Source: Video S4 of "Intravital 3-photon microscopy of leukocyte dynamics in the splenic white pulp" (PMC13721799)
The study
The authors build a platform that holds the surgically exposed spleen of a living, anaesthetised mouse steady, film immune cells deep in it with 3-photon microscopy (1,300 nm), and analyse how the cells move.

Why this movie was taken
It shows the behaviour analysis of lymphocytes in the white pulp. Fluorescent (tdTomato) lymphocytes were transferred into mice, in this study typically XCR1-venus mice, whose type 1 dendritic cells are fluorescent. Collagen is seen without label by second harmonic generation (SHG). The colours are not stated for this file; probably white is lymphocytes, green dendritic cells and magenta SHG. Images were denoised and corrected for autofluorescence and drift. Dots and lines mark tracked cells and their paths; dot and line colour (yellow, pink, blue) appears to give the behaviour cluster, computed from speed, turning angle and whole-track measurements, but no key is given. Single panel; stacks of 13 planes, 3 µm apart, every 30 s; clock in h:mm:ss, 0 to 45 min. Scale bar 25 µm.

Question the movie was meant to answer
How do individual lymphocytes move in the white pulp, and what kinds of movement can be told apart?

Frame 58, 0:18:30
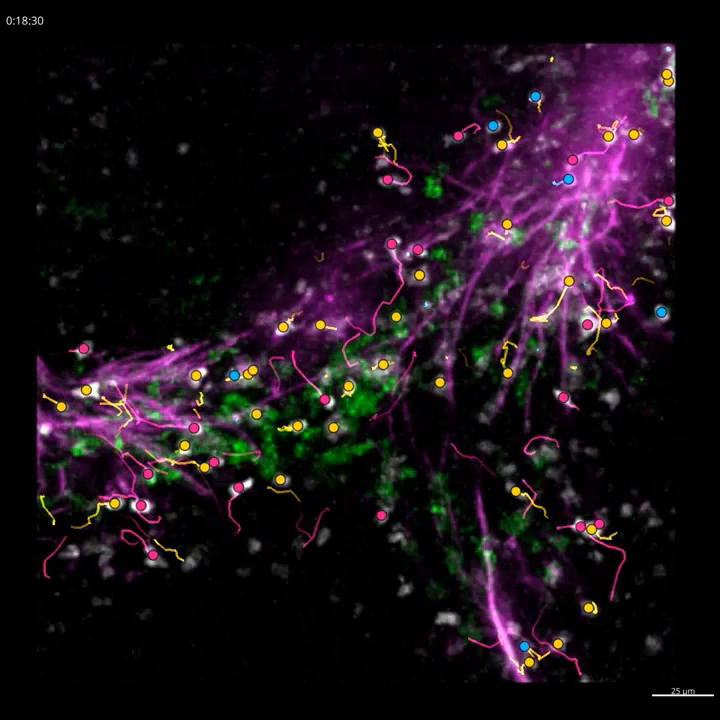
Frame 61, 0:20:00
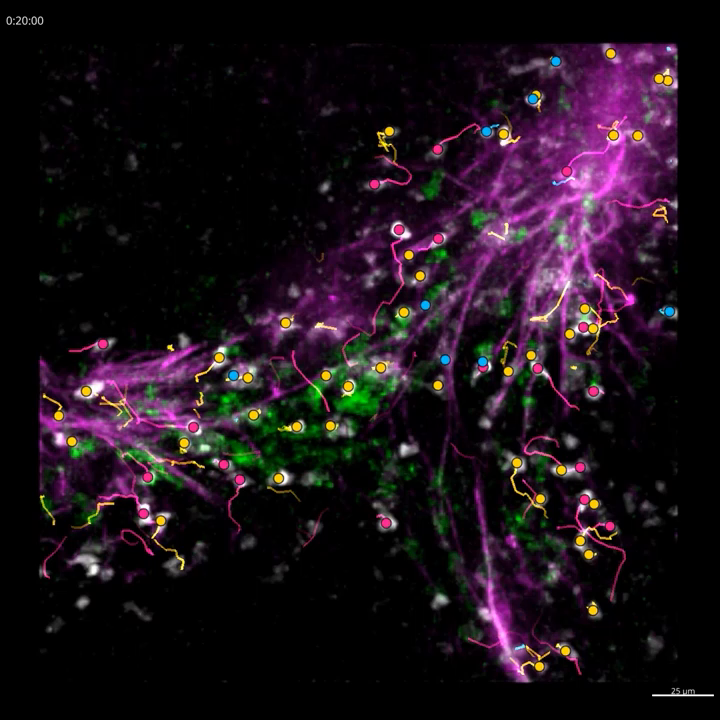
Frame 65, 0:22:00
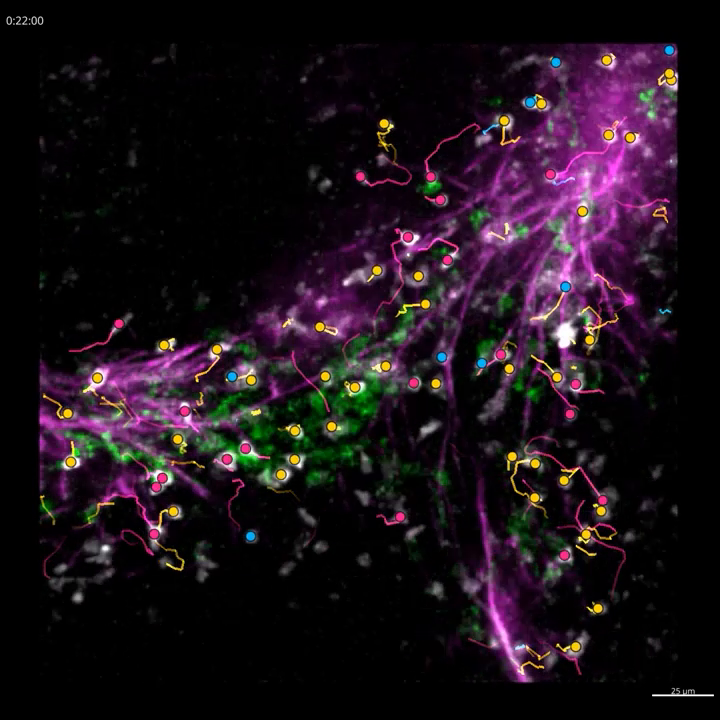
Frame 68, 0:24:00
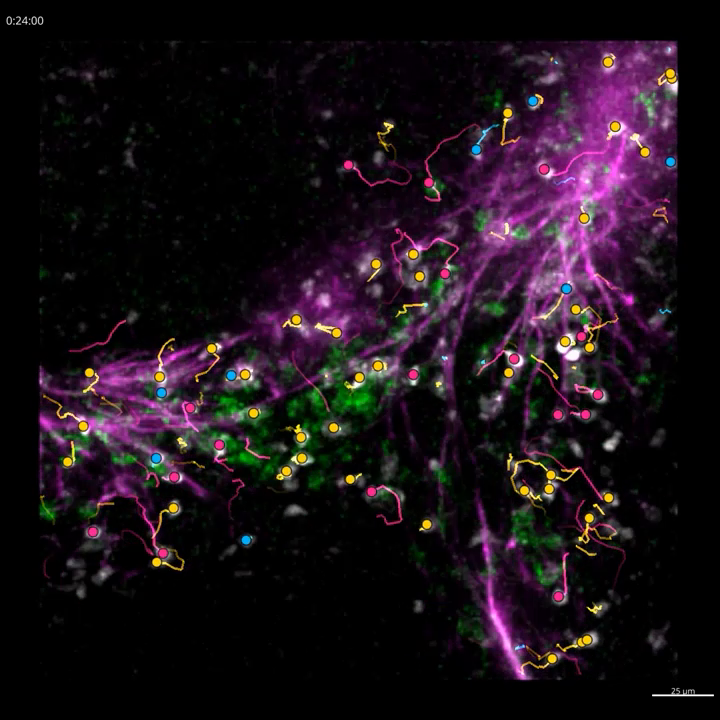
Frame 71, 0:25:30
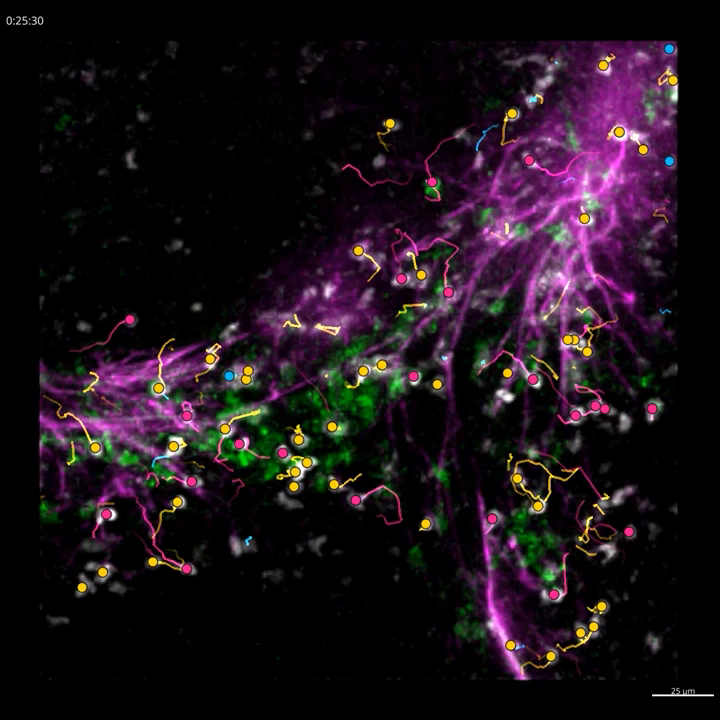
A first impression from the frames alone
The static pair's site captures a moving lymphocyte and later carries a row of up to four marks. Seen: a brighter crawling-class cell moves about the upper edge of the bundle (about 0:18:30-0:24:30), drifts roughly 10 µm back toward the dim pair, and from about 0:28:00 stays within about 3 µm, next to the pair, for at least ten minutes. At 0:38:30 four marks sit in an almost straight row parallel to the collagen, where two sat at 0:00:00. The notes treated the pair as possibly inert or autofluorescent. Capture of a clearly mobile cell makes a retaining site more plausible. Inference: the row could mark a stromal strand, a narrow perivascular space or one elongated host cell on which lymphocytes arrest.

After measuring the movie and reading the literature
Row of cells is mostly one static clump
In this one recording, the "row of four cells" seen in a single frame is one lymphocyte that settled beside a static granular bright body, plus three marks that the cell-finding software most likely placed on that one body.

What could not be tested comes first. There is no z stack, spectrum, marker or segmentation mask, so the body's identity, contact in depth and the splitting of detections are inferred. All counts concern one body and one arriving cell in one recording.

The first reader saw a moving lymphocyte come to rest beside a static dim pair, and later a row of four marks. The first is real. The cell wanders along the upper edge of the collagen bundle, turns back and from f76 to f102 stays for 13 minutes, 11-13 µm from the centre of the site; at f103 it steps about 4 µm onto the site's left edge. It is there in overlay-free Video S2 too.

The row exists in 1 of 90 frames, f97: the mobile cell plus three marks on a static patch. That patch usually carries two marks (33 of 38 frames before the arrival), sometimes three (3) or one (2).

The strongest evidence is the authors' own Video S2 and Fig 2B, the same field before and after processing. In the original the pair is a single granular mass whose grains persist (correlation 0.80 over 2.5 min, 0.57 over 10 min). Processing leaves it at 0.92 of its brightness, while the arriving cell rises in 11 of 11 samples and moving detections by a median of 1.56. A segmenter set for 10 µm cells could well split such a body.

Some results go against this. Two lobes in the corrected image and the usual two marks would also fit two packed cells. 8.6% of moving detections have ratios below 0.92, and one of five other static bodies gave 1.68. The original display is exactly neutral, so autofluorescence and ingested tdTomato cannot be told apart. I put over-segmentation of one body at 85%.

Does the site capture lymphocytes? Two mobile tracks came within 14 µm; one stayed 19 minutes, one stayed 1. At 332 control spots 19.7% of entries stayed 10 minutes or more, and 52% of spots had at least one such stay. One stay here is therefore ordinary, though two entries cannot rule capture out.

The paper describes the correction and pictures the body, but the passages and figures I read, Fig S2 included, do not say that it carries behaviour-class marks. The nearest known work is the source itself. What is left is a practical caution from one object: check static bodies before counting slow behaviour classes. Its effect on the paper's proportions was not measured.

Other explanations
(a) Retaining site that captures lymphocytes. For: 1 of 2 mobile tracks entering stayed 19 min, then reached the body edge. Against: control spots do this too (52% of 332 have at least one stay of 10 min or more; 19.7% of entries), and 27 of 35 long stays are not within 8 µm of any of the six static bodies. n = 2 is too small to refute it. About 5%. 
(b) Two dead or arrested tdTomato lymphocytes packed together. For: two lobes, usually two marks. Against: one granular mass in the original, low processing ratio. About 12%. 
(c) Real row of three or more separate lymphocytes on a strand. Against: 1 of 90 frames; no separate moving bodies without overlay. About 2%. 
(d) Arriving cell at another depth than the body: untestable in a projection through 13 planes, 3 µm apart. 
(a) and (d) concern the arriving cell and may coexist with the other readings.

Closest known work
Nearest: PMC13721799 (source, opened): same field; says autofluorescence must be corrected and pictures the body before and after. What is left: only that this one residual body still carries behaviour-class marks in the movie. 
PMC11850795 (Cecelia, opened at 'autofluorescence'): same channel-division pipeline; no such case in the passages read. 
PMC7614509 (opened in passages): tingible body macrophages in lymph-node germinal centres are stationary among motile B cells; similar static phagocyte, but a marked population in another organ and region. 
PMC7237890 (opened in passages): splenic T cells latch onto perivascular stroma; red pulp recognised partly by autofluorescence; resembles the retaining-site reading but describes migrating cells, not one pause. 
PMC8093439 (opened, word search gave no match; abstract only): intravital macrophage autofluorescence.

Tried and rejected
Early-late pattern correlation (0.77; control median 0.70) did not discriminate. A first moving-cell ratio (1.94) was biased by choosing cells in the corrected movie; repeated from the original (1.56). The processing ratio is not uniform over static bodies (one of five others 1.68). Colour test for autofluorescence abandoned, display exactly neutral. Capture test against control spots found nothing unusual, with n = 2 entries; control spots were drawn from track positions and overlap. Automatic splitting of mmc4 failed twice; done by frame number. Searches gave no direct match for lymphocyte pauses at autofluorescent spleen bodies.

